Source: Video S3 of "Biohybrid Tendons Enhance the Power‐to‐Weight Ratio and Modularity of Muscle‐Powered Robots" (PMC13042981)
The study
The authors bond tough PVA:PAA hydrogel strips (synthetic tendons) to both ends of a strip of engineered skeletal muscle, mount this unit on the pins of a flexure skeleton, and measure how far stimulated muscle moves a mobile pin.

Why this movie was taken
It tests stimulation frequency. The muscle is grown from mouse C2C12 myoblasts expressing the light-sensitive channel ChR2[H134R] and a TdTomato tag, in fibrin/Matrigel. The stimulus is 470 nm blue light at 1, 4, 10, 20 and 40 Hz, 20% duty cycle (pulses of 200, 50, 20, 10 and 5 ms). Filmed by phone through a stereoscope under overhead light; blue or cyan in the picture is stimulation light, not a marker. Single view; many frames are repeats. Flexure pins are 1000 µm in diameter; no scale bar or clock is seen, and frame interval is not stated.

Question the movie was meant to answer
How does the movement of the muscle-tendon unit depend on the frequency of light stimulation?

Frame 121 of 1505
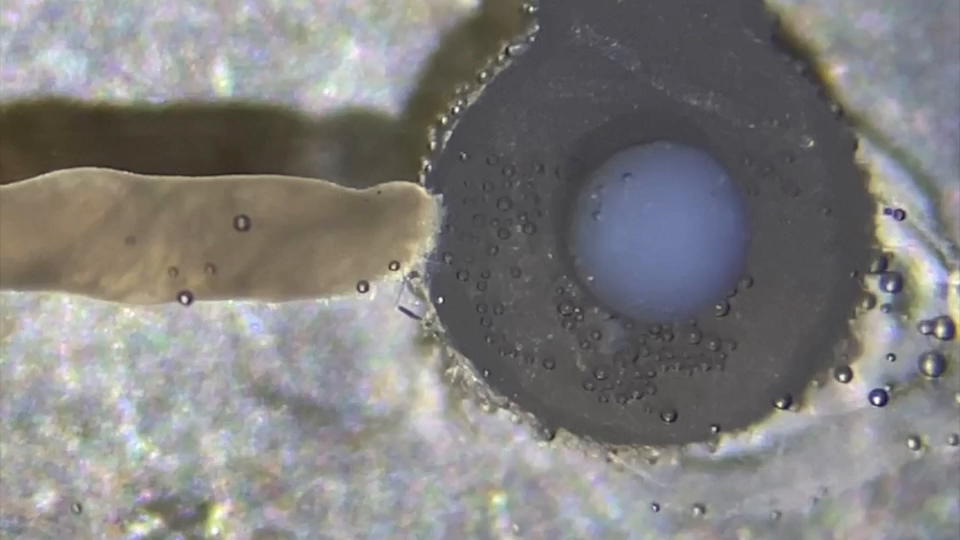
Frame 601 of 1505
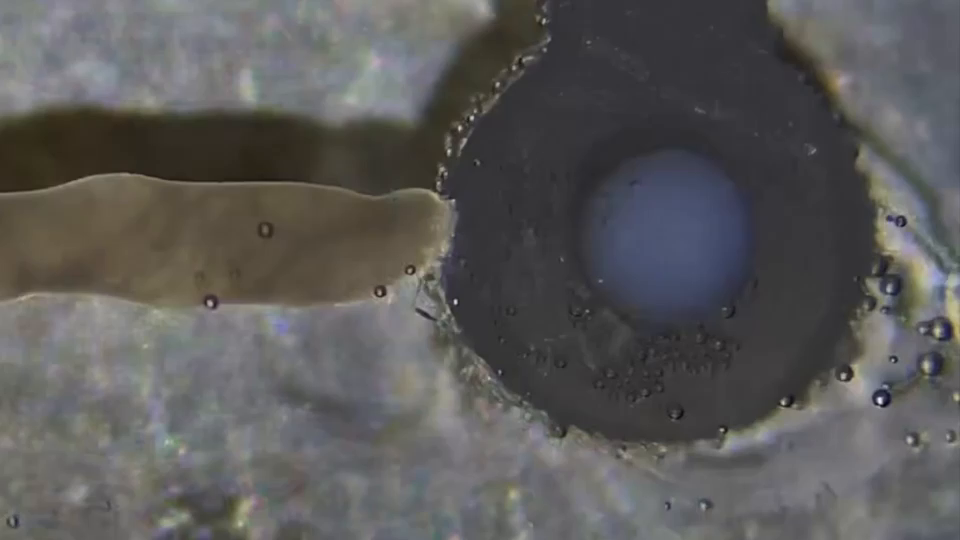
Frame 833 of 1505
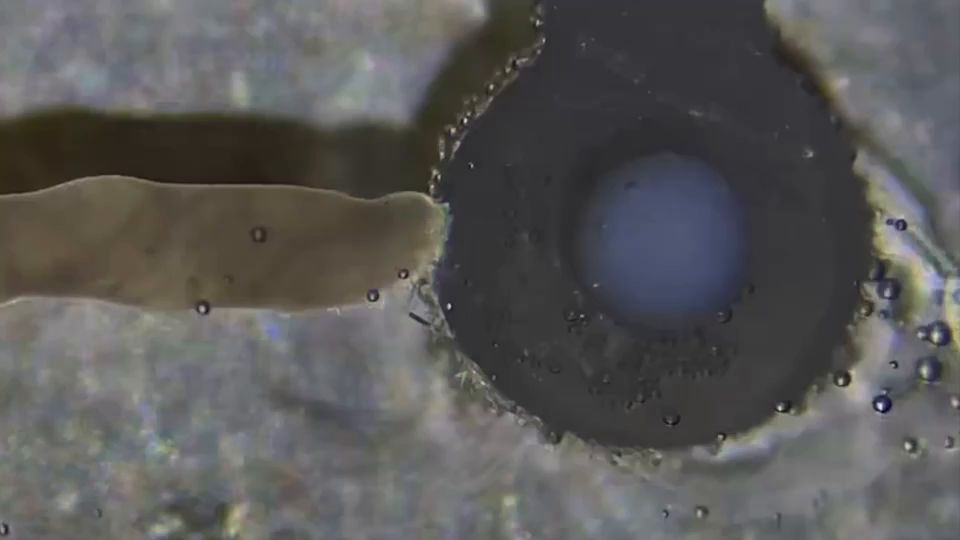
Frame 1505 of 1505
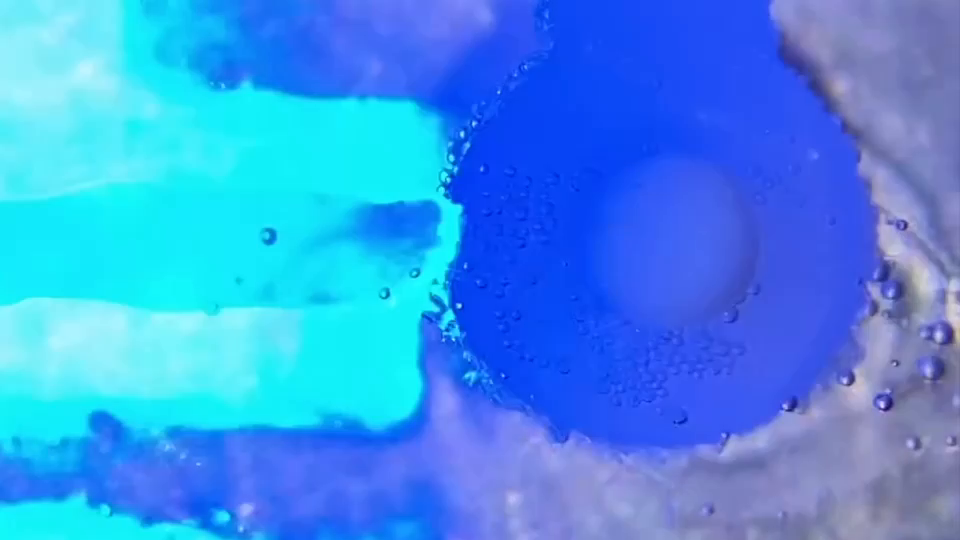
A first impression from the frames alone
The camera may be phase-locked to the stimulus, so the smooth pull at 10-40 Hz could hide twitches. In the kymograph the bright light bands of the 4 Hz run recur about every 15 frames, so at 30 frames per second only every other pulse is recorded strongly. The 10 and 20 Hz runs show no blue wash at all, while 40 Hz looks continuous. Many frames are repeats. An effective rate near 10 images per second would explain all of this: 4 Hz gives 2.5 images per pulse, which alternates hits and misses, while 10, 20 and 40 Hz are whole multiples and are sampled at one fixed phase. A real ripple would then look frozen, and each displacement would be the value at an unknown phase. This goes beyond missed peaks: apparent fusion at 10 Hz is not secure, and part of the fall with frequency could depend on phase. The effective rate is my inference.

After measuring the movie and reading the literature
Hidden twitches come from skipped frames, not camera
The missing blue flashes and smooth pull at fast stimulation are best explained by our copy of the movie keeping only every third frame (10 pictures a second); the two sister movies decoded in full hold 30 differing pictures a second, and the authors' own plot still shows twitches at 10 and 20 Hz.

When muscle is stimulated faster than it can relax, twitches ride on a sustained pull and finally fuse. Whether a film shows that ripple depends on how often, and when in each cycle, pictures are taken. The first reader suspected that a camera working near 10 pictures per second froze the ripple at 10-40 Hz.

The main limit first: S3's skipped frames could not be obtained, so its unique images were not counted.

The pattern is real in the pictures supplied. At 4 Hz strong blue recurs exactly every 15 file frames, 8 of 8 times. None of 48 kept frames at 10 Hz and none of 47 at 20 Hz is blue, yet exposure drops and the pin moves at onset, so light was present.

The likely cause is our decoding. Every third frame was kept, and 1 Hz flashes lie 30 file frames apart, so the kept series runs at 10 per second, the very rate inferred. Two sister movies decoded in full, S1 and S5, contain no duplicates in 583 consecutive pairs. S2 and S4, kept every second frame, show 61 of about 66 expected 4 Hz pulses; the five misses are all in S4. Thinning their light pattern by three recreates one lit frame in five at four of six offsets. Taking one frame per stimulus cycle freezes visible motion in S1 (3 of 3 patches). Thinning therefore suffices; that it alone acts in S3 is inferred.

Phase is unlikely to explain the fall with frequency. The tracker sees 17 micrometres of ripple at 4 Hz, where five phases are sampled, and relaxation there (25.9 to 17.0 micrometres in 50 ms) would hide at most a 1.5-fold larger peak at 20 Hz and 1.2-fold at 40 Hz, against a 29 micrometre peak at 4 Hz. This rests on one run and assumes similar relaxation; the 10 Hz level is only loosely bounded.

The authors do not claim fusion at 10 Hz. Figure S5A plots ripple at 4, 10 and 20 Hz and none at 40 Hz, and the text reserves tetanus for 40 Hz. 

What survives is modest. Camera and stimulus do hold a fixed phase relation. The Methods give no frame rate and zero each trace on its mode; plotted steps are about 8 micrometres, so small ripple or a steady pull at 40 Hz could go unseen. The nearest paper opened, on cilia, already shows that thinned movies misreport rhythmic motion. Nothing biological is new; I score this as a viewing artefact.

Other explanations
1. S3 itself has only 10 unique images per second (first reader). For: kept frames behave so. Against: equals the decoder step; 0 of 583 duplicates in S1 and S5; S5A ripple. Not directly tested in S3. 0.04.
2. Pull truly fused at 10 Hz. For: smooth kept trace. Against: one phase per cycle cannot show ripple; S5A plots steps of about 8 um. 0.03.
3. The fall with frequency is mainly phase. Bound, an inference from one 4 Hz run: relaxation 25.9 to 17.0 um in 50 ms (time constant about 120 ms), so a trough reading at 20 or 40 Hz could hide a peak only about 1.5 or 1.2 times larger (near 16 and 5 um, against 29 um at 4 Hz). Assumes similar relaxation in each run; 40 Hz tracking is poor; the 10 Hz value is only loosely bounded (about 2.3-fold). 0.07.
4. At a native 30 per second, 10, 20 and 40 Hz all fold onto three fixed phases (arithmetic). Ripple would be undersampled but not frozen, except where exposure blurs it. Probably true, but limited.
5. Paper's 20 Hz ripple is one-pixel flicker or blue-wash error of its tracker (steps about 8 um). Cannot tell.

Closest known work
Nearest, opened in passages: PMC9178357 thins fast movies of beating cilia to 30-300 fps and finds that low rates misreport the beat and that Nyquist is unreliable for setting the rate. Same: effect of thinning on a periodic biological motion. Differs: cilia, not stimulated muscle; no locking to a stimulus. 
PMC13247415, opened in passages: optogenetic muscle filmed at 30 fps, checks Hz near-tetanic. Same kind of stimulus; differs in tissue mounting and no sampling question. 
PMC13042981, opened: same experiment, ripple plotted. 
Left as new: nothing biological; only a note about this copy of S3.

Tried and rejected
First registration crashed and was rewritten. Skipped S3 frames sought and not available. Tracking in blue frames is poor (correlation down to -0.16 for a pin frame at 1 Hz, 0.4-0.7 at 40 Hz for most patches), so the 40 Hz number is not relied on. Residual ripple at 10 and 20 Hz in kept frames (sd 1.4 and 0.6 um) is uninformative, one phase only; the same tracker finds 17 um at 4 Hz. My earlier statement that S4 shows every 4 Hz pulse was wrong and is withdrawn. Four literature searches returned no paper, judged by titles and openings, on this locking in biohybrid muscle.

